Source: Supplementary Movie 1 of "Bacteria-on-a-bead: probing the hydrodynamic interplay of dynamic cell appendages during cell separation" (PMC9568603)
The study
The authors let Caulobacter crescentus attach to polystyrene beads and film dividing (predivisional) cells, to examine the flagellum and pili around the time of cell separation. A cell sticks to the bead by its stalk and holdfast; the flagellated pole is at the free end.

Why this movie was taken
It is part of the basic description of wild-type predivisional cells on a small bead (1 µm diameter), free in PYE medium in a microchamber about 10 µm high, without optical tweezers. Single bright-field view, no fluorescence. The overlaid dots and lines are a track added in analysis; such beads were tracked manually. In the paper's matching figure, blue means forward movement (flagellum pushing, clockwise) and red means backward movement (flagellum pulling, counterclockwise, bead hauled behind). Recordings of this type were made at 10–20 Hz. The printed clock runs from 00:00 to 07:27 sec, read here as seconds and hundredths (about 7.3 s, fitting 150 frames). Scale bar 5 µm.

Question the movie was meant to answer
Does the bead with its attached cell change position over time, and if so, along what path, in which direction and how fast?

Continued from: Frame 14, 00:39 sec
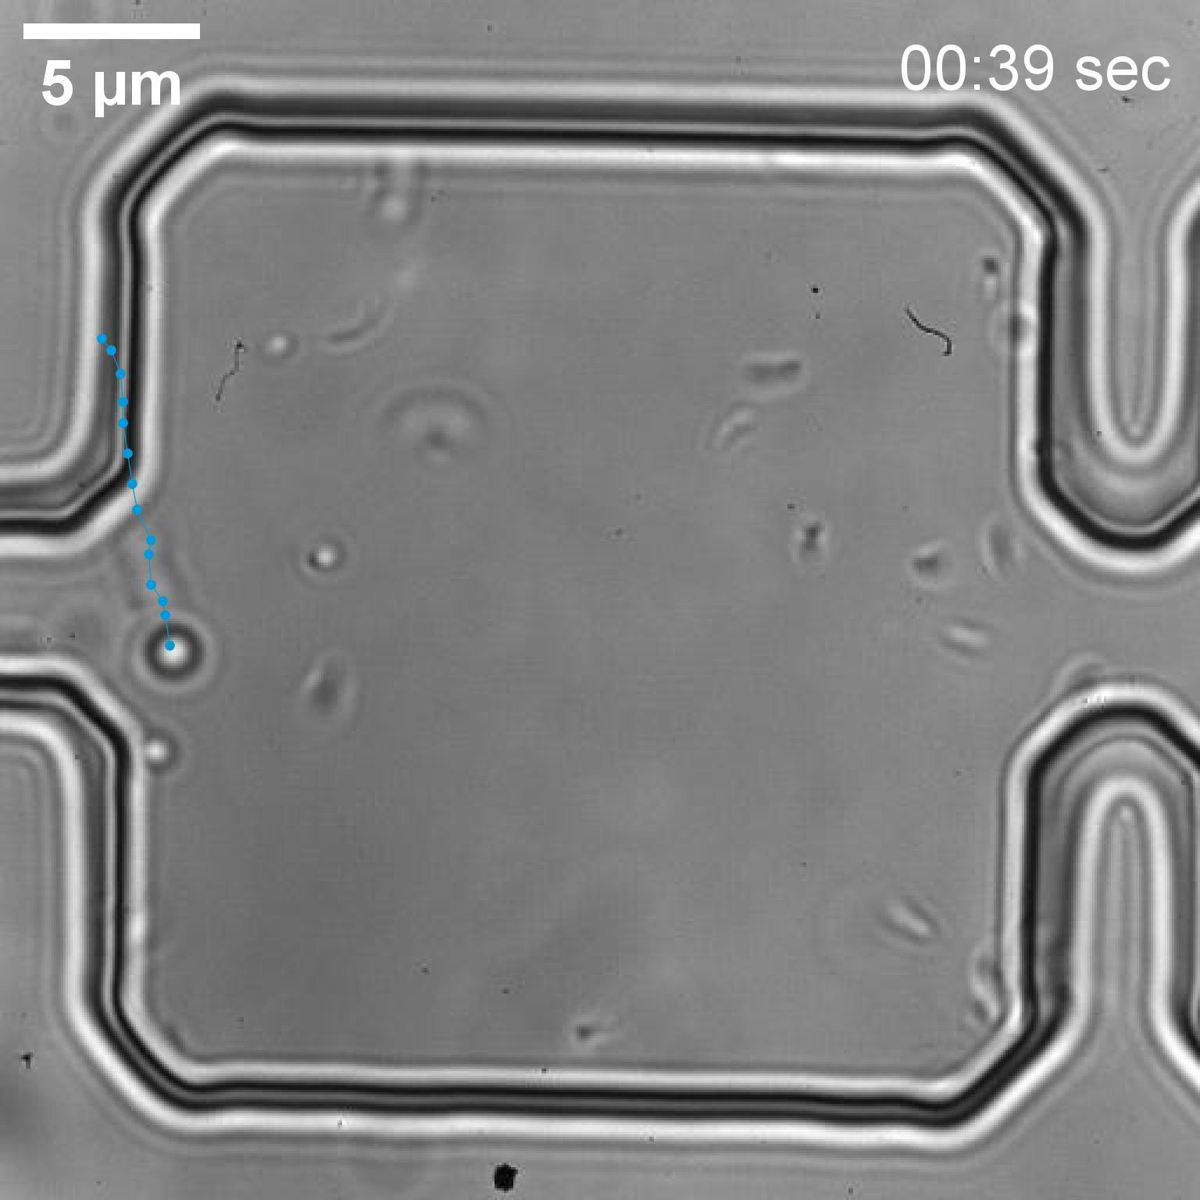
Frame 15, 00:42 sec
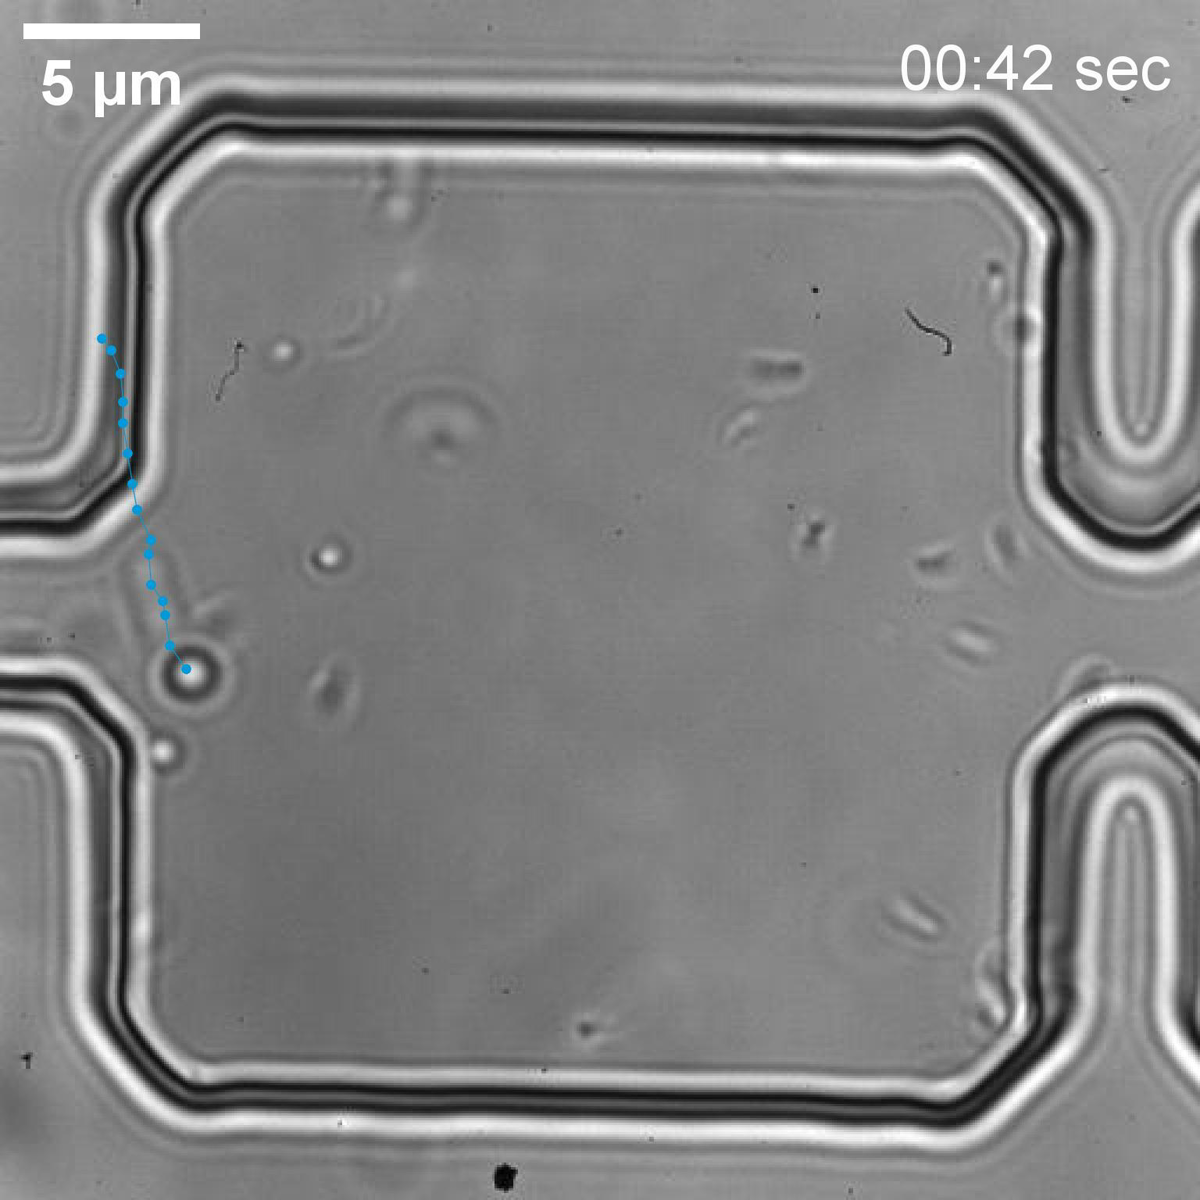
The flagellum probably kept pushing without interruption. Once the small sideways shift shared by the walls and other cells is removed, the bead and its cargo cell advance about 0.7 µm in 0.05 s, or roughly 14 µm/s, matching the running average. The heading tilts a little further toward the chamber interior, but over one step rotational wobble or diffusion could explain that as easily as real steering.

The faint paired edges behind the bead move on with it and stay joined to its rear, which strengthens the reading that they outline the attached cell, with the bead in front as pushing requires.

A second faint smear now lies beside the bead on its inner side, but it is probably not part of this pair. A similar blur stood in the mouth of the opening 0.1 s earlier, on the bead's other side. If the two are one object, it crossed the bead's path at about 35 µm/s, more than twice the bead's speed, and is probably a bead-free cell swimming through at another depth.

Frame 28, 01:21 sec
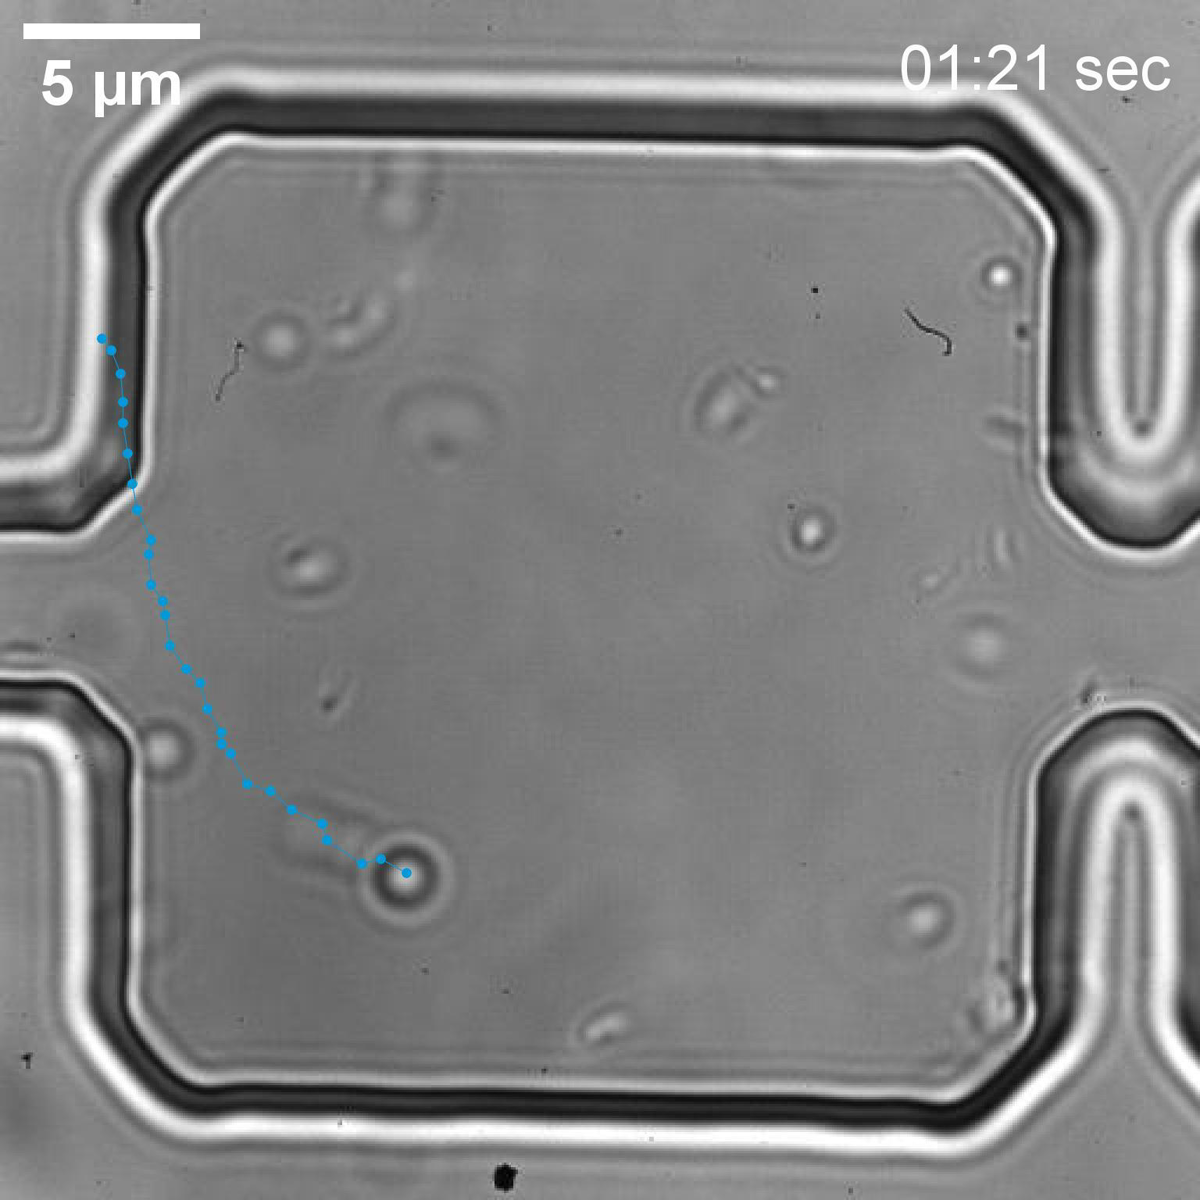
The flagellum probably keeps pushing, but the heading is now turning steadily. The bead travels about 8.5 µm in 0.65 s, roughly 13 µm/s without reversal, while its path bends about 30° toward the chamber interior, the same sense as before. That curve may reflect drag near the floor or ceiling, or rotational diffusion.

The faint, elongated body stays behind the bead all the way and turns with the path, so it is very probably the attached cell: bead in front and cell behind is what pushing by the free-pole flagellum should produce.

The bead-free swimmer that passed beside the bead goes on across the chamber at about 35 µm/s, nearly straight and on a different heading, while other cells stay put. That argues against bulk flow and suggests that the bead's drag slows its cell. Walls and resident cells change contrast together, showing refocusing; the bead's continued visibility suggests it may also have changed depth.

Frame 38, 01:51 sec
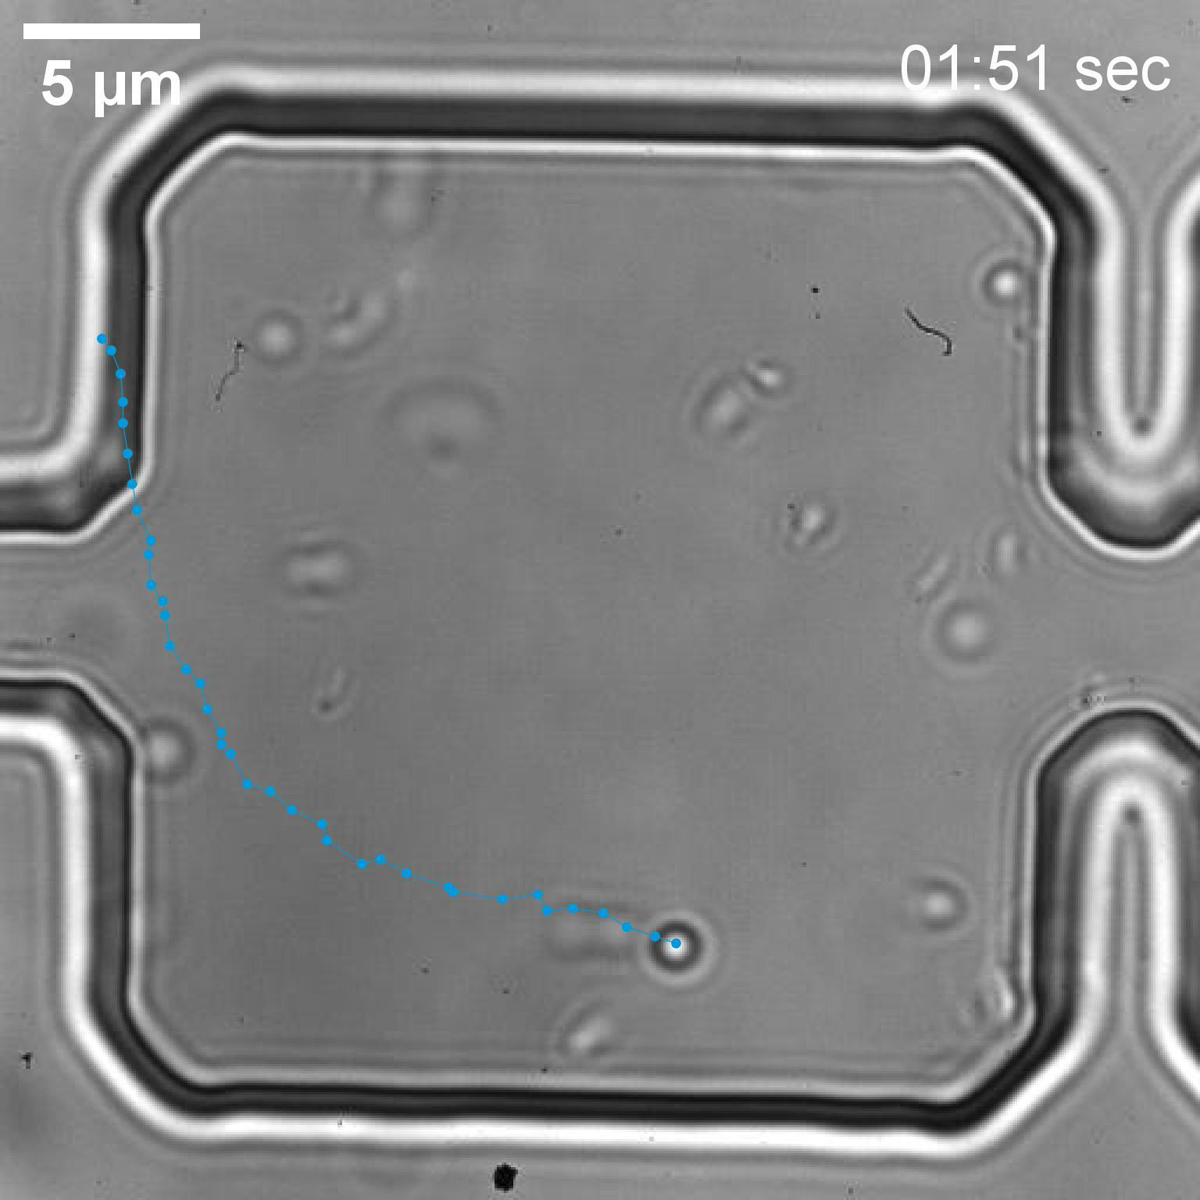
The flagellum probably keeps pushing without a reversal. The bead and its cell cover about 7.9 µm in 0.5 s, roughly 16 µm/s, in line with earlier averages. The bead never pauses: each step is 0.7–1.2 µm, and the much more uneven spacing of the track points comes mainly from placing them by hand. What variation remains is no more than diffusion and body wobble could give, so the motor shows no sign of stopping.

The faint cell body stays behind the bead throughout, close to the direction of travel, which strengthens the case for forward swimming by a flagellum at the free pole.

The path turns only about another 15° in the same sense and then runs nearly straight. Steady circling from drag near the floor or ceiling, which I suggested earlier, therefore looks less likely, and rotational diffusion fits better. The bead's blur halo tightens while the walls look unchanged, so the pair probably also changed depth. Its heading converges gently on another chamber wall, still about 4 µm away. Resident cells only wobble in place, giving no sign of bulk flow.

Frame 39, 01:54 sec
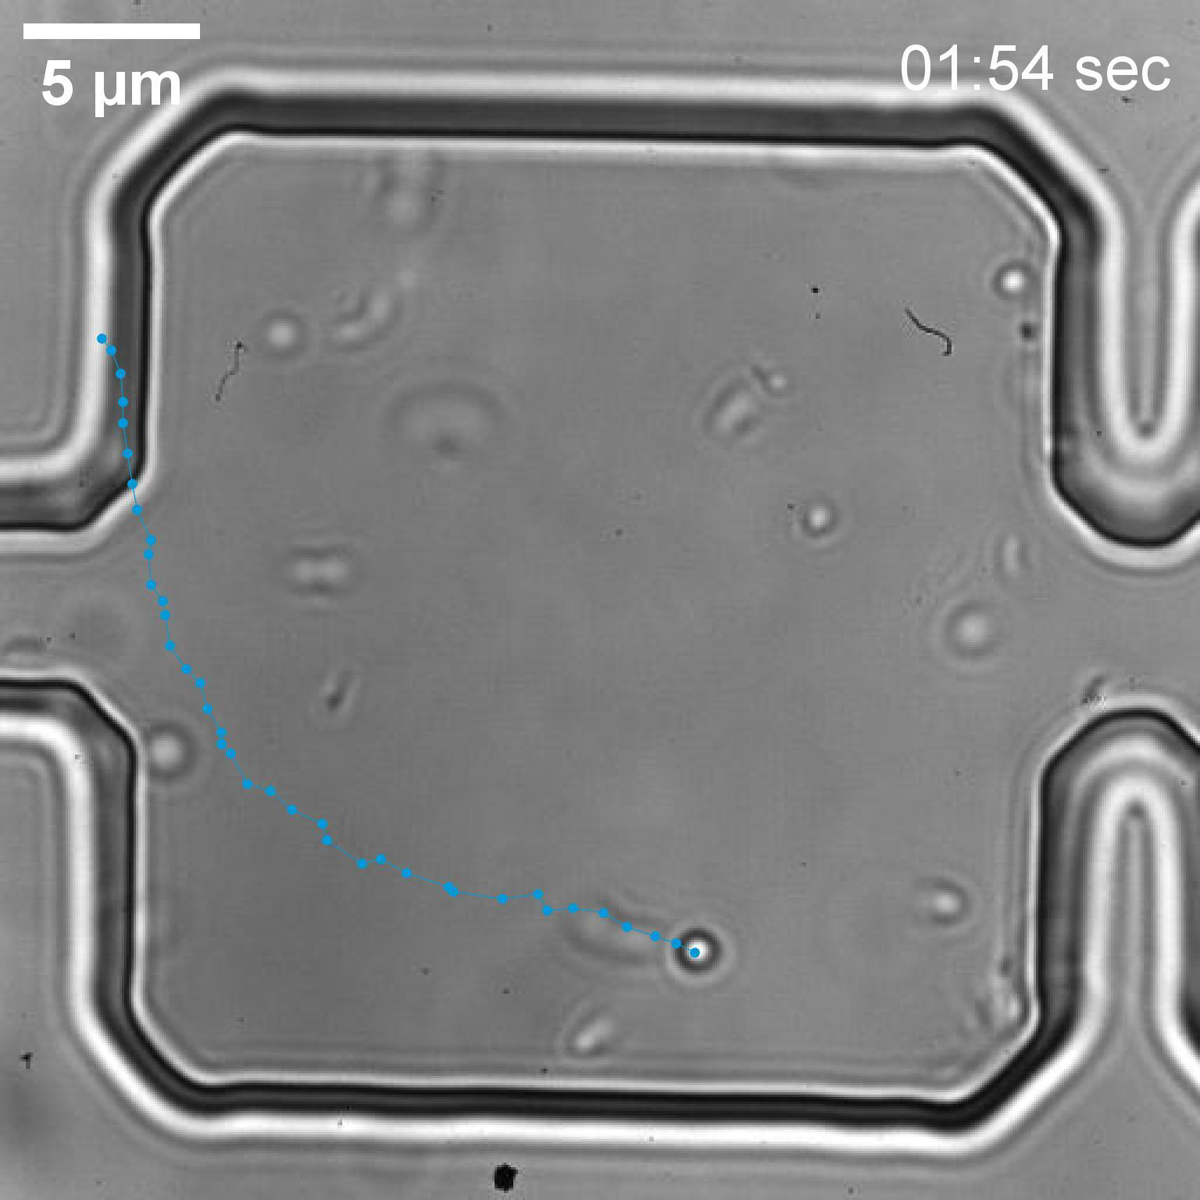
The flagellum probably still pushes the bead ahead of its cell, with no reversal. The chamber walls and resident cells share a small sideways shift; once that is removed, the bead advances only about 0.5 µm in 0.05 s, or roughly 10 µm/s. That is below the running average but within the scatter that diffusion and body wobble add to a single step, so it does not show that the motor slowed.

The attached cell still trails the bead, and its faint outline now slants toward it, where it lay flatter a frame ago. The body may be swinging as it counter-rotates against the turning filament, which would suit a cell whose long axis is slightly offset from the swimming axis, though a change in tilt through focus could look similar.

Resident cells keep their places relative to the walls. One in the chamber interior changes from elongated to round, but several residents and a side wall change contrast in the same frame. Refocusing may therefore explain it as well as a cell tilting toward the optical axis while attached at one end.

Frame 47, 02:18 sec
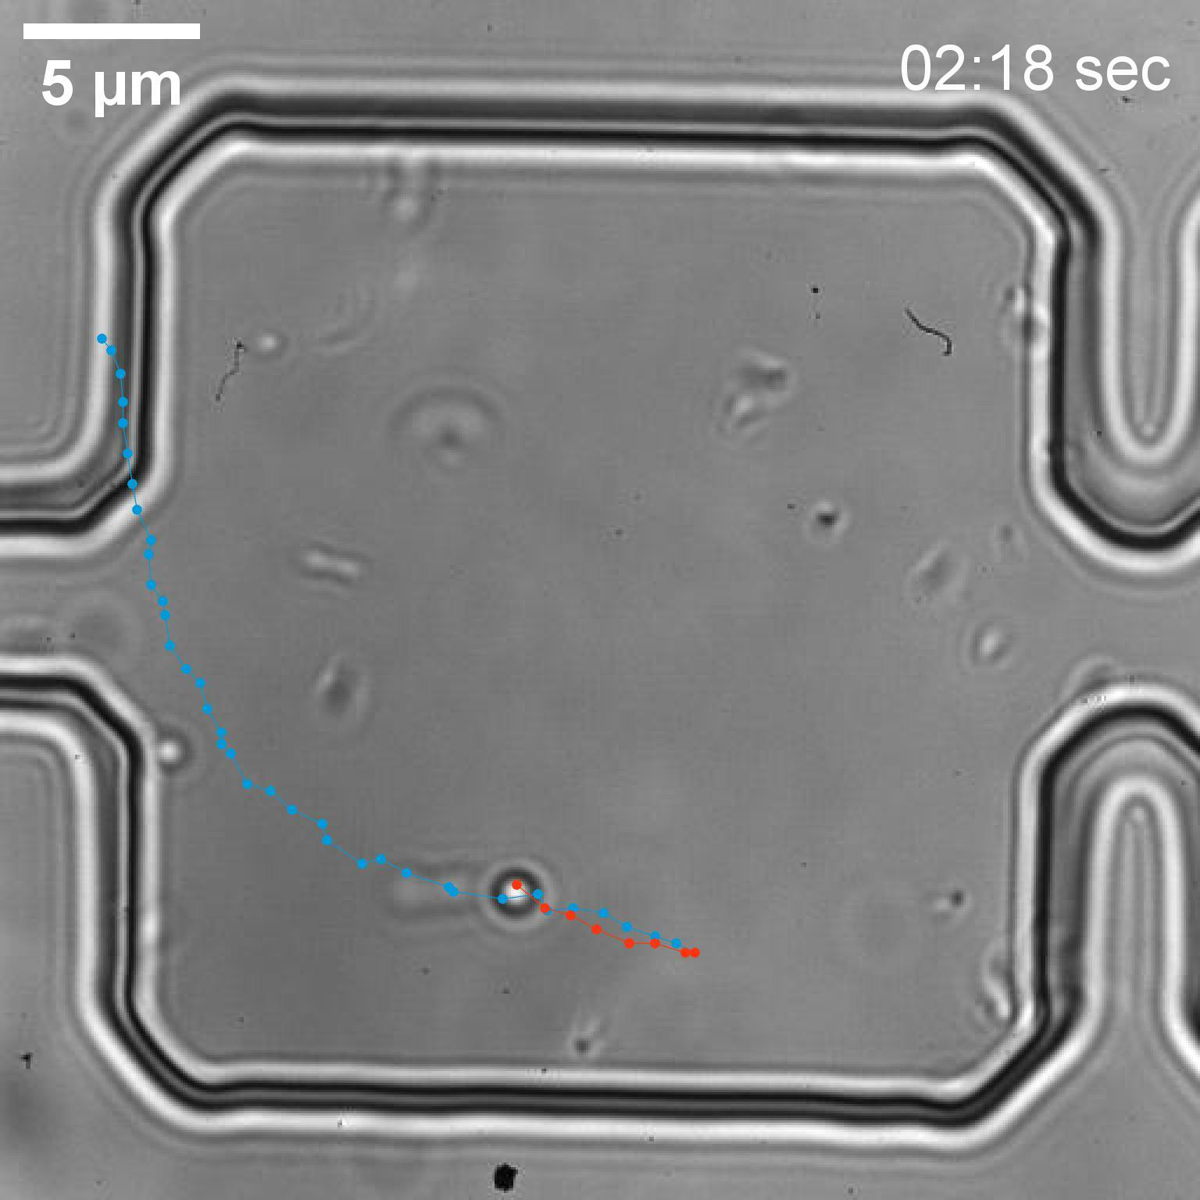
The flagellum has probably switched from pushing to pulling, so the cell now hauls the bead backward. The pair reverses within a single frame and covers about 5.5 µm in 0.35 s, roughly 16 µm/s, nearly retracing its path. The faint cell body stays on the same side of the bead throughout: it trailed before and now leads. The pair therefore did not turn around; the thrust changed sign, supporting the authors' switch to backward coding. The nearest wall was over 3 µm away and resident cells held their places, so neither collision nor flow explains this.

With a single filament, a motor switch from clockwise to counterclockwise rotation can reverse travel almost at once. In free Caulobacter swarmer cells this switch gives near-180° reversals, whereas sharp "flicks" come when backward swimming turns forward [PMC8175578], which fits this nearly straight retrace.

In the last 0.05 s the bead advances only about 0.4 µm, perhaps noise or another switch beginning. Walls and resident cells change contrast together, so refocusing, not cell behaviour, explains much of their altered appearance.

